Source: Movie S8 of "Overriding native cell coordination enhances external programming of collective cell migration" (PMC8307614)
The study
The authors grow sheets of primary mouse skin keratinocytes, vary cell–cell adhesion (through calcium in the medium, blocking antibodies or a calcium chelator), apply a direct-current electric field, and measure how the sheets move.

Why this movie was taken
It tests brief chelation of extracellular calcium with BAPTA (20 µM, 1 h) on sheets cultured in high calcium (1.0 mM), followed by a 2 V/cm field along the horizontal axis. Grey images, apparently phase contrast; no fluorescent marker is mentioned. Three sheets side by side: left, labelled 1.0mM, apparently the high-calcium sheet without BAPTA (inferred from the label); middle, BAPTA-treated and stimulated in 1.0 mM calcium; right, BAPTA-treated and stimulated in 0.05 mM calcium. A red circle beside the clock marks field on. The clock runs 0 to 540 min, 10 min per frame; the first hour is probably the pre-stimulation (BAPTA) hour, followed by 8 h of field. Scale bar 500 µm.

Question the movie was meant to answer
Does brief chelation, and the calcium level during stimulation, affect how a high-calcium sheet and its edges behave in the electric field?

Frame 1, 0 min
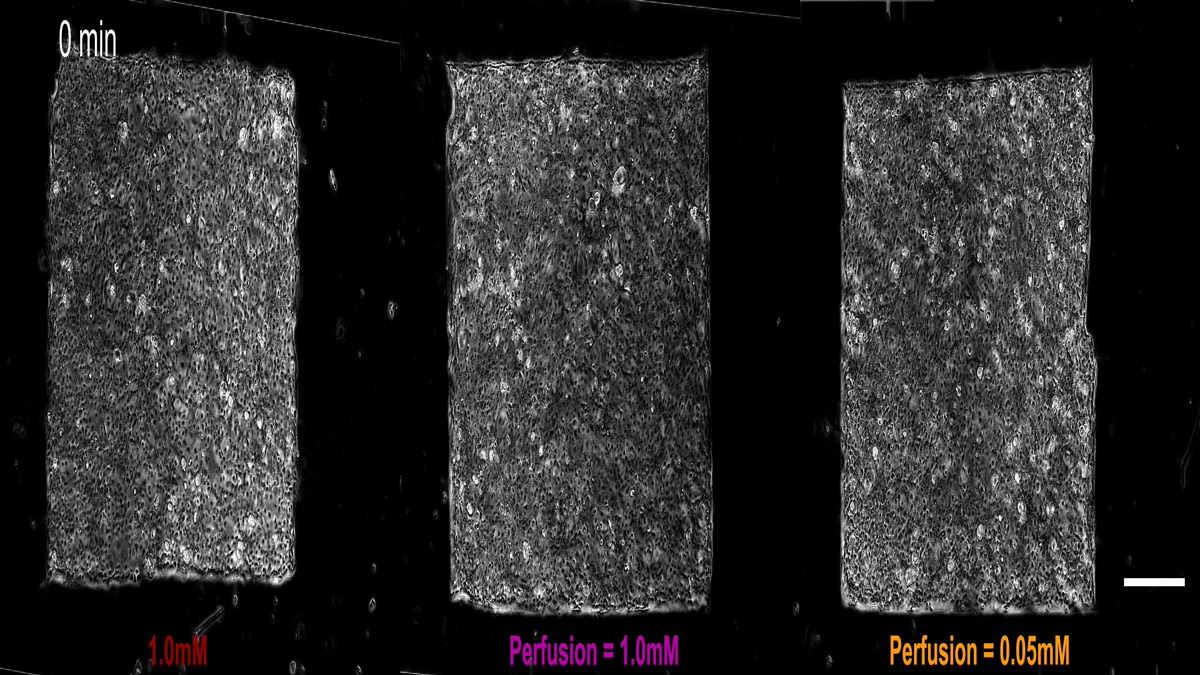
Each of these three sheets is a confluent layer of mouse skin keratinocytes whose mechanics depend on extracellular calcium. Calcium stiffens the ectodomains of E-cadherin so that it can bind E-cadherin on neighbouring cells, while catenins tie it to actin inside; calcium also supports desmosomes and pushes keratinocytes toward differentiation. In other work, keratinocytes in a direct-current field polarise and crawl, usually toward the cathode, probably through asymmetric membrane receptors and PI3K signalling that bias Rac-driven protrusion. In a strongly bonded sheet, each cell's response must compete with the pull of its neighbours. BAPTA should loosen those bonds briefly; returning calcium to 1.0 mM should let cadherins re-engage, whereas 0.05 mM should keep adhesion weak.

The field is still off, and all three sheets are intact and closely matched. Their cells are tightly packed, and the close-up of the sheet destined for low calcium shows no gaps between them, so any chelation has not visibly separated cells. The borders are nearly straight, still keeping the roughly 2.1–2.2 mm square outline in which they were grown, with little outward spreading; the display draws sheets and cells out about twofold across the field axis, so their elongated look is not cell shape. Scattered bright, rounded cells are probably dividing, loosely attached or being shed. Junction strength itself cannot be read from this unlabelled image.

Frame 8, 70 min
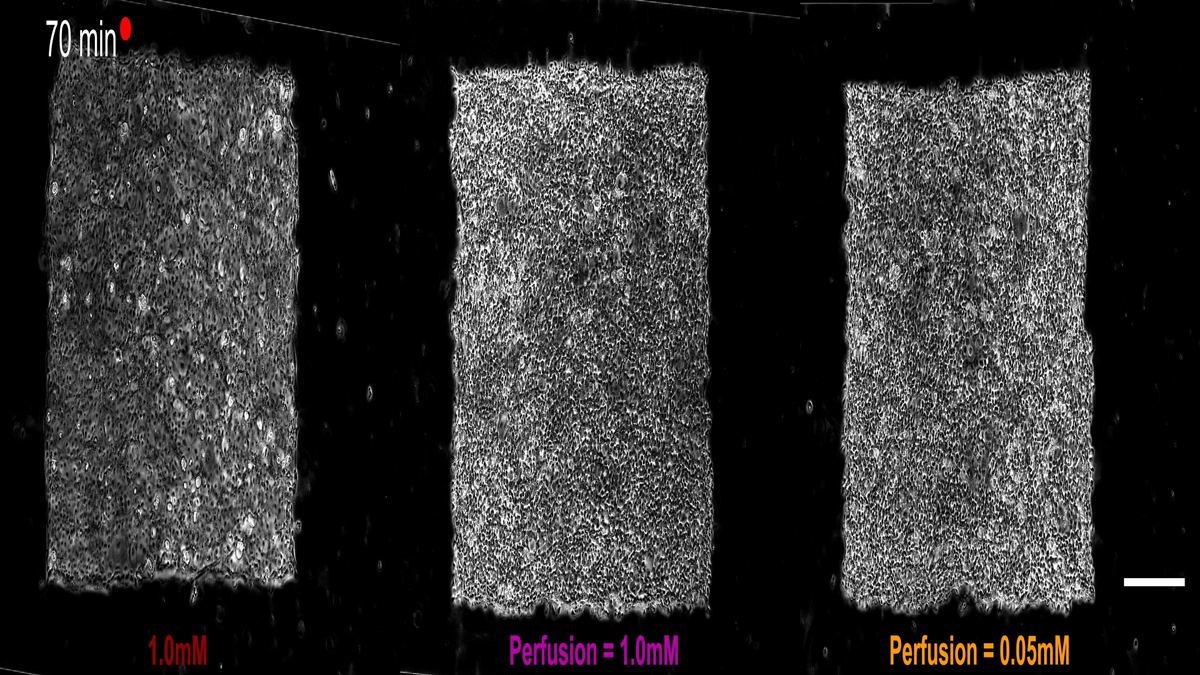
Chelation has loosened both treated sheets, and it did so before the field came on. Within 10 minutes their flat, closely fitted keratinocytes become individually outlined by bright rims, first and most fully in the sheet destined for low calcium, and by 30–40 minutes the change is nearly complete in both. Phase contrast brightens where cells thicken and their edges steepen, so the cells have probably rounded up as calcium-starved cadherins let go and actomyosin pulled each cell inward. The sheets still hold together, perhaps through matrix attachment and remaining desmosomes. Their borders turn ragged and withdraw slightly in places, by about 25 µm on the side that will become the rear, as if a continuous tensioned margin had broken into separately contracting cells. The unchelated sheet keeps its flat texture, so imaging or time alone is not the cause.

Ten minutes into the field, no sheet has visibly shifted toward either electrode, and the two treated sheets remain alike.

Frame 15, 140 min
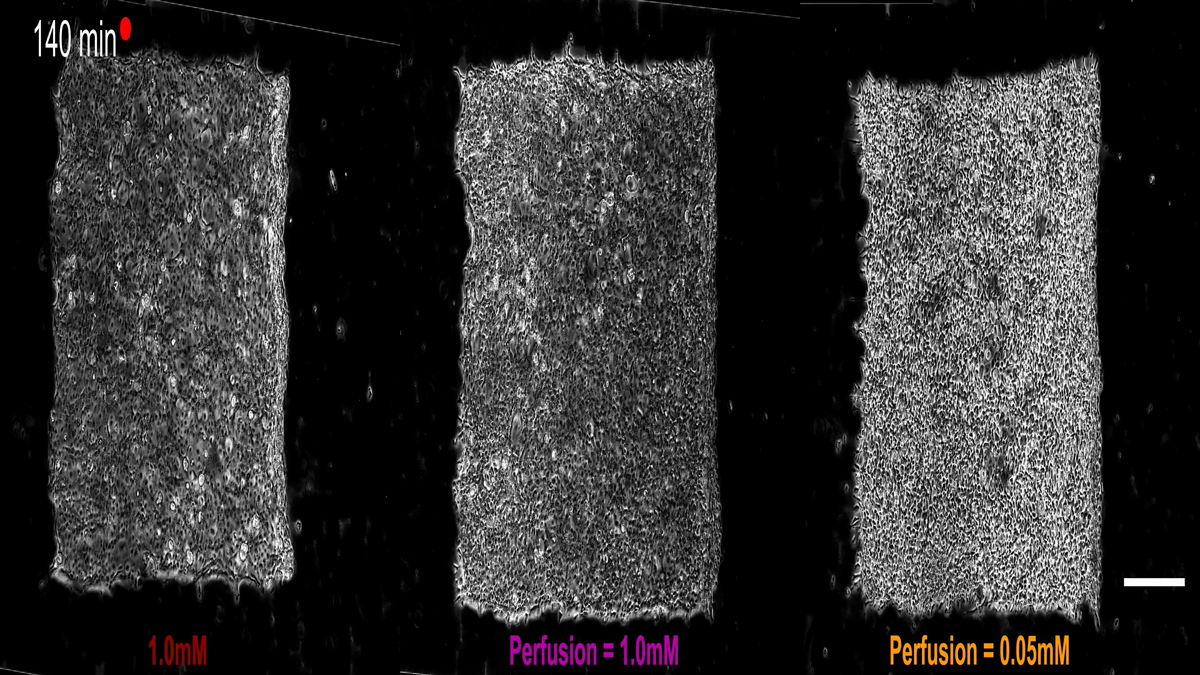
Calcium now separates the two chelated sheets. In 1.0 mM, the keratinocytes begin losing their bright rims within 10–20 minutes and are largely flat by 140 minutes, probably because E-cadherins re-engage and cells spread against one another again. In 0.05 mM, they stay individually outlined.

The field response is now visible in all three sheets. The low-calcium sheet shifts as a body toward one electrode, probably the cathode: its interior moves about 165 µm and its rear about 130 µm, becoming scalloped with faint cell traces outside, but its front only about 60 µm. The re-bonding sheet moves the same way, its interior by about 110 µm and its front by roughly 50 µm before stalling near 130 minutes.

In the unchelated sheet the interior drifts forward only 15–40 µm, while the front collapses backward by about 90 µm between 80 and 130 minutes. Only the outer 200 µm or so pulls back; cells farther in still advance, so the two meet in a thick bright band. Strong junctions may transmit contraction through this margin, but injury is a good alternative: in another movie of this study, a medium-calcium sheet's retreating front fills with cells marked by EthD-1, a dye that enters damaged cells. This movie carries no such marker.

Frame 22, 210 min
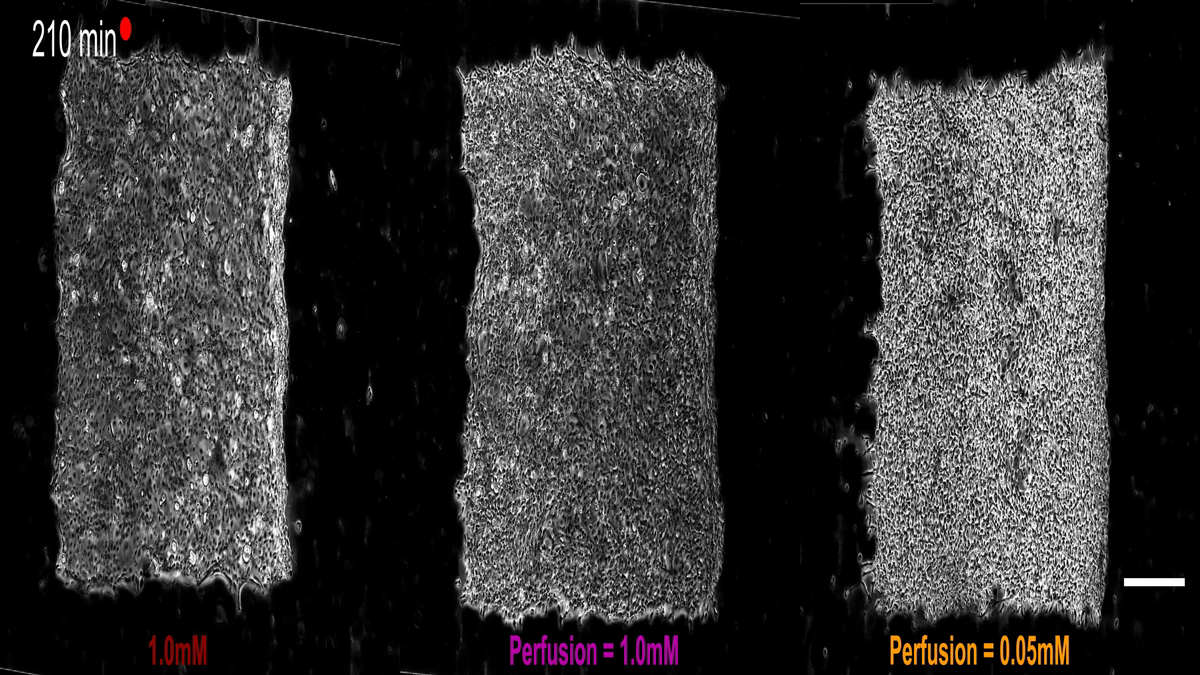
The low-calcium keratinocytes keep migrating as a collective, and the front remains the slowest part of the sheet. The interior is carried roughly 140–150 µm toward the leading side, about 2 µm/min, and the rear gains 100 µm or more, while the front gains only about 60 µm. The sheet is therefore shortening along the field, so cells must be crowding or piling up behind the leading margin. Guidance seems to act on cells throughout the sheet rather than on leaders towing followers. Edge cells may respond less or have to crawl onto bare substrate, but some may be injured: in another movie of this study, with the same treatment, EthD-1 begins to mark damaged cells along the leading edge at this stage. At the rear, the scallops deepen and a few cells are left behind, as weak junctions would allow.

The re-bonded sheet shows the same mismatch more strongly. Its interior still drifts 80–95 µm and its rear indents by up to about 95 µm, but its front scarcely moves, and cells there pack into rows parallel to the edge. The unchelated front has stopped withdrawing and keeps its thick band, while its interior and rear creep forward about 35 µm. Brief chelation thus spared the front that collapse, even though calcium was restored.

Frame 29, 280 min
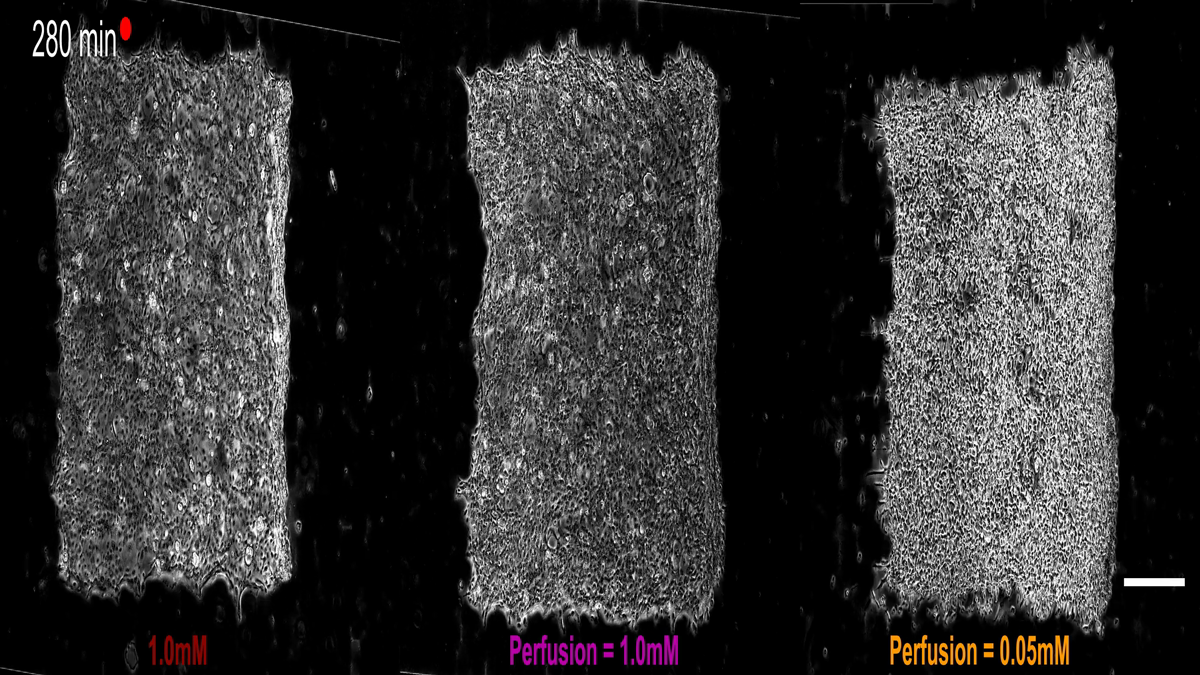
The low-calcium keratinocytes keep migrating with little loss of speed, more than three hours into the field. Interior cells travel another 125–130 µm and the rear about 100 µm, while the front gains about 70 µm. A thin patch behind the front ends up closer to it, so cells are still crowding there. The lateral edges, parallel to the field, also fray and open gaps: the dense body draws inward across the field, while the outermost cells hold their distance from the midline and travel forward almost as fast as the body. Weak junctions probably let the border stretch and part rather than stay taut.

The re-bonded sheet keeps its mismatch as it slows: interior cells and rear drift roughly 60 µm, but the front is nearly stalled, with lines of cells packed parallel to it. Guidance therefore still reaches its interior; restored adhesion, or damage at the margin, may make the front harder to advance, without the earlier collapse.

The unchelated sheet still creeps, its interior by about 20 µm. Its front holds, and its lower border curves inward between anchored points, as expected of a cohesive edge under tension.

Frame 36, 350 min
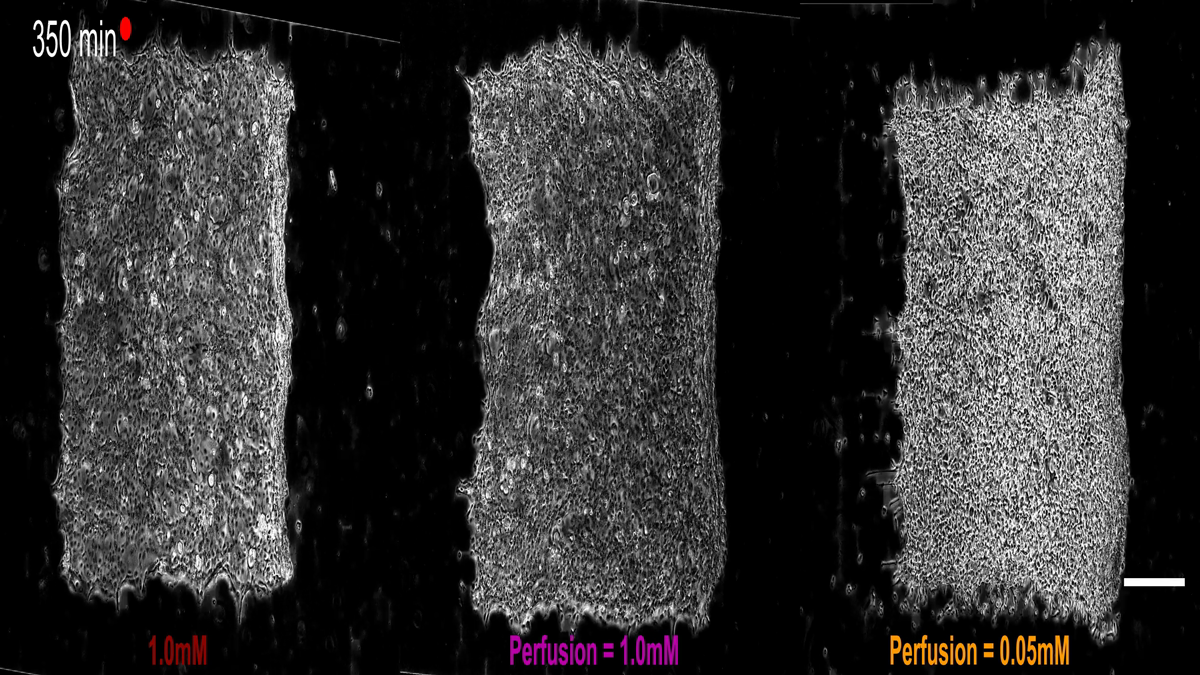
The low-calcium keratinocytes are still migrating nearly five hours into the field, though more slowly than at first: interior speed has eased from about 2.4 µm/min in the first hours to about 1.8. Interior cells travel about 115–130 µm and the rear roughly 100 µm, while the front gains about 75 µm. Along the lower half of the front, a thin, flatter rim bulges ahead of the dense body and gains more, up to about 115 µm near its end. These cells are probably spreading onto bare substrate as crowding builds behind them. The elongated thin spots behind the front shrink, and the leading corners flare sideways while the lateral edges behind them fray, so some crowding may be relieved outward. At the rear, stuck cells and strands stay put as the sheet moves on.

The re-bonded sheet slows: interior cells drift about 45 µm, the rear curves inward between corners that lag, and the front remains stalled. Its lateral edges instead push outward, as a free cohesive edge can. The unchelated sheet inches forward, its interior by about 20 µm and its rear by about 25 µm, while its front recovers only about 10 µm, so tension and attachment are near balance but its cells have not stopped responding.

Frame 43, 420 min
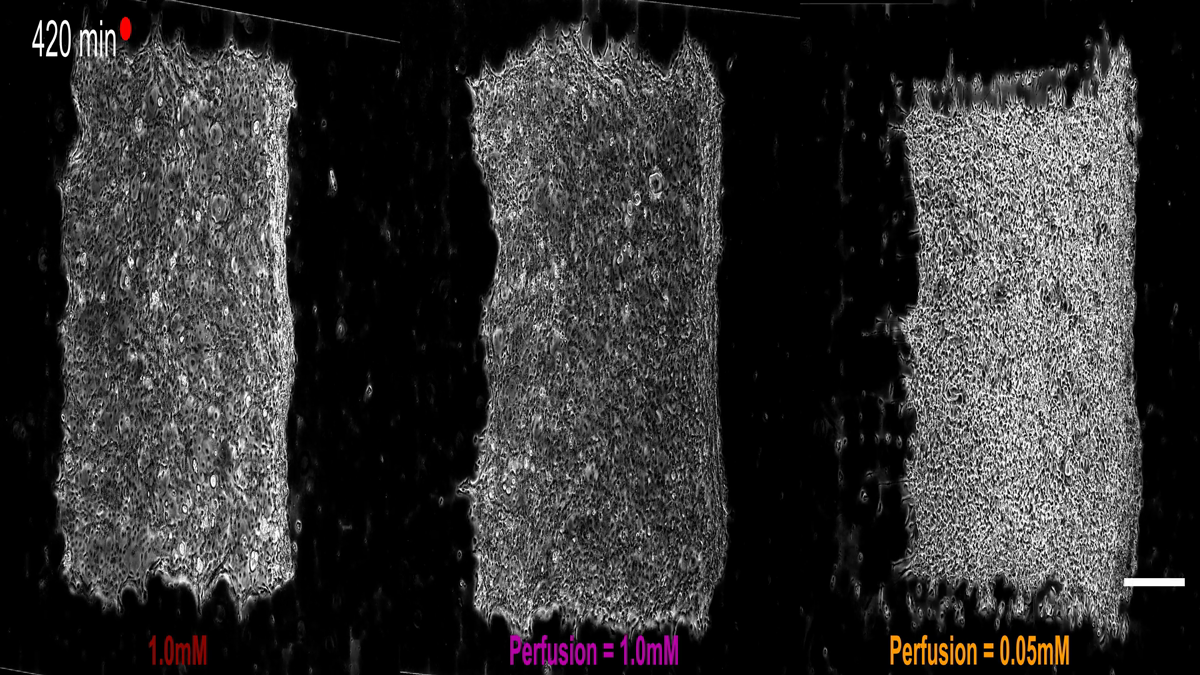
The low-calcium keratinocytes keep crawling as a collective six hours into the field, and the front now keeps up with the rear. Front and rear each advance roughly 80–105 µm, while interior cells move about 110–125 µm, so the sheet travels at almost constant length with only mild crowding behind its front. Edge cells may have become more motile, or compression behind them may help push the margin forward; this movie cannot separate the two. The lateral edges fray further. The dense body draws inward, leaving stretched strands and loosened clumps that still travel forward as fast as the body, so the border is being pulled apart across the field, probably through weak junctions, rather than dragged along it.

The re-bonded sheet slows again: interior cells drift only about 33 µm and its rear indents slightly, while its front makes a small advance of 10–15 µm after hours of stalling. Its earlier guided movement is fading, consistent with strengthening adhesion and resistance at the front, though loss of directional sensing is not excluded. The unchelated sheet drifts forward only 10–20 µm, front included.

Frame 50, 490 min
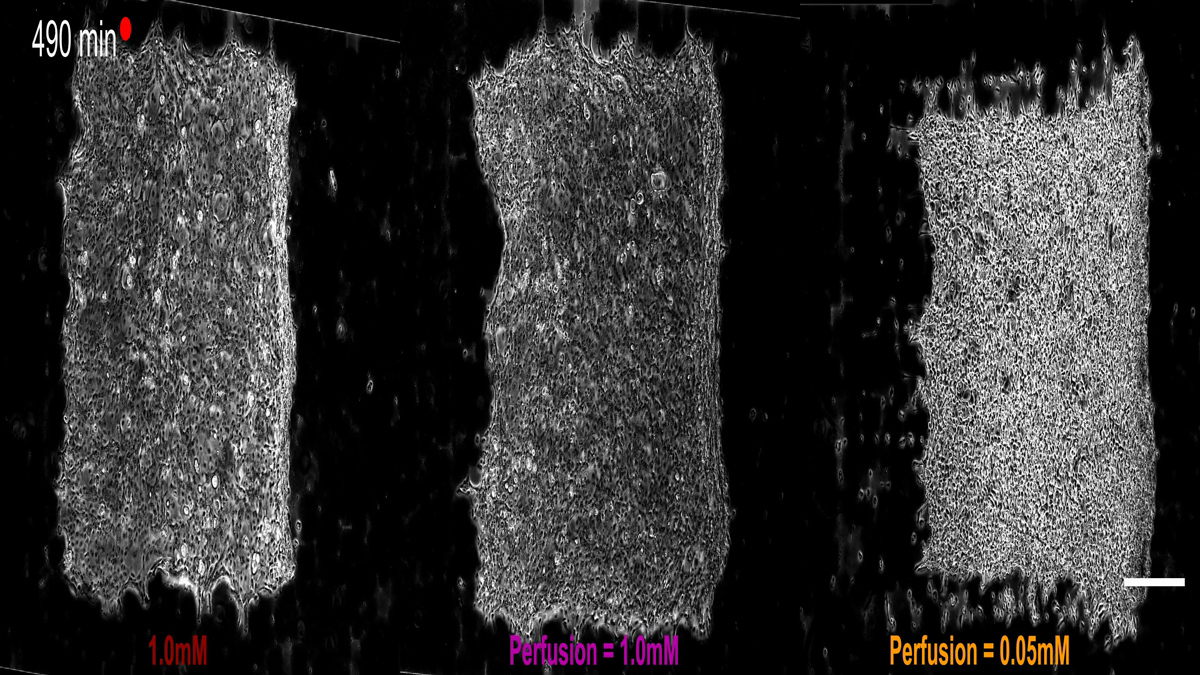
The low-calcium keratinocytes are still migrating seven hours into the field, and their front is no longer the slow part of the sheet. It advances roughly 120 µm, about as far as the interior (105–120 µm) and the rear (about 110–125 µm), so crowding behind the margin has stopped increasing. The early front lag was therefore temporary: margin cells may have needed time to become motile or gain traction, or crowding behind them may have helped. The lateral edges keep tearing into separate strands as the dense body draws inward, yet these strands travel forward at least as fast as the body, so even loosely connected cells still follow the field.

In the re-bonded sheet, interior cells drift only about 20–30 µm, and the front, moving again, gains about 20 µm, so the mismatch between them has nearly gone as both slow. The upper rear bows inward by roughly 50 µm, probably under tension between slower corners. The unchelated sheet shifts forward by only 10–20 µm, front included, so continued field exposure moves it very little.

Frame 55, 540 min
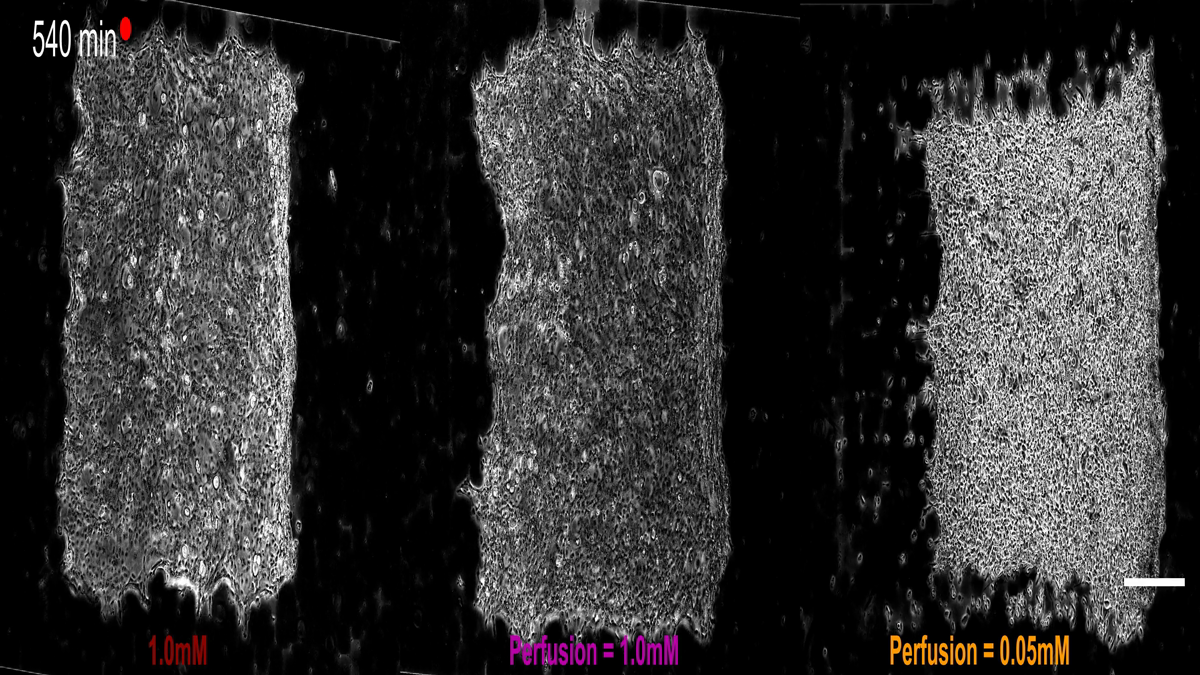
The low-calcium keratinocytes are still crawling together after eight hours of field, but more slowly than at the start. Interior cells advance about 75 µm in 50 minutes, or 1.5 µm/min against 2.4 in the first hours, so the response declines gently rather than failing. The front gains about 95 µm and the rear 55–70 µm, so the sheet has begun to lengthen slightly and crowding behind the front may be easing. Weak junctions probably let each cell follow the field with little drag from neighbours. The cost is cohesion at the borders: strands have separated along the lateral edges, although they keep pace with the body, and small groups trail from the rear.

The re-bonded sheet has almost stopped: its interior drifts only 10–20 µm, its front gains about 10 µm and its rear about 20 µm. The unchelated sheet moves less than 10 µm through most of its interior, and its front about as little.

Brief chelation therefore spared the front from collapse but gave mobility that faded in 1.0 mM calcium, whereas low calcium sustained it. Restored adhesion is the likeliest brake, although calcium also affects signalling, and these sheets cannot show whether low calcium would suffice without BAPTA.

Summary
Calcium-dependent adhesion sets how far a keratinocyte sheet can act on a directional electrical cue. At 0 min the three sheets look alike. Within 10–40 min, before the field, chelation gives the cells of both treated sheets bright individual outlines, probably as cadherin bonds loosen and cells round up. After field onset near 60 min, the sheets diverge. In 1.0 mM calcium, treated cells flatten again by 140 min, probably re-bonding. Their interior drifts toward one electrode, presumably the cathode, at up to about 1.6 µm/min, fading to about 0.3 by 540 min; the front stalls from about 130 to 350 min, then creeps. In 0.05 mM, cells stay outlined and migrate throughout, easing from about 2.4 to 1.5 µm/min. The front lags until about 350 min, then keeps pace, ending roughly 560 µm forward and the rear about 720 µm, while lateral edges fray and some cells are left behind. The unchelated sheet's front collapses back about 90 µm by 130 min into a thick band, then slowly recovers more than half, while its interior drifts forward at under 0.6 µm/min, almost stopping by the end.

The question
Yes, both seem to matter. Brief chelation lets the front of a high-calcium sheet avoid the early collapse seen without BAPTA (140 min), even when stimulated in 1.0 mM, but the interior drift fades and the front gains little (210–540 min). Low calcium after chelation sustains migration of the whole sheet, at the cost of ragged borders (280, 420, 540 min). The answer is clear for these three sheets and partial for mechanism, since each condition is one sheet and calcium also affects signalling. Other movies of the study help. Without a field, a high-calcium sheet spreads at both edges with no net drift, so the drift and front collapse follow the field. With an E-cadherin-blocking antibody, a high-calcium sheet drifts at about 1.6 µm/min and its front is spared, pointing to E-cadherin adhesion as a brake. A sheet grown in low calcium migrates without BAPTA, but no high-calcium sheet was switched to low calcium without it, so chelation's necessity in that switch is untested.

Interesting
1. The low-calcium front lags its interior for hours, then catches up. Damage is one likely cause: in another movie with the same treatment, EthD-1 marks a growing line of injured cells along the leading edge, starting one to two hours into the field. Yet marking kept building as that front sped up, so traction or crowding may matter too. The lag is clear; its cause is uncertain. Traction-force microscopy with EthD-1 and density tracking could test this.

2. The low-calcium dense body narrows across the field by about 13%, while its outer lateral cells keep their distance from the midline and travel forward as fast as the body, so gaps open between them. Inward contraction or crowding of the body, against cells anchored or crawling outward at the border, probably stretches weak junctions until they part. I am confident of the fraying, less of its cause. Tracking edge cells while varying matrix adhesion, with a no-field low-calcium control, would help.

3. The re-bonded sheet's drift fades over hours after its cells have flattened by 140 min. Slower junction maturation, such as desmosomes or actin linkage, may be the brake, but lost sensing is possible; drift also fades in the E-cadherin-blocked high-calcium sheet, so E-cadherin alone may not explain it. I am moderately sure. Live E-cadherin and desmoplakin imaging, plus re-chelation late in the field, could separate these.

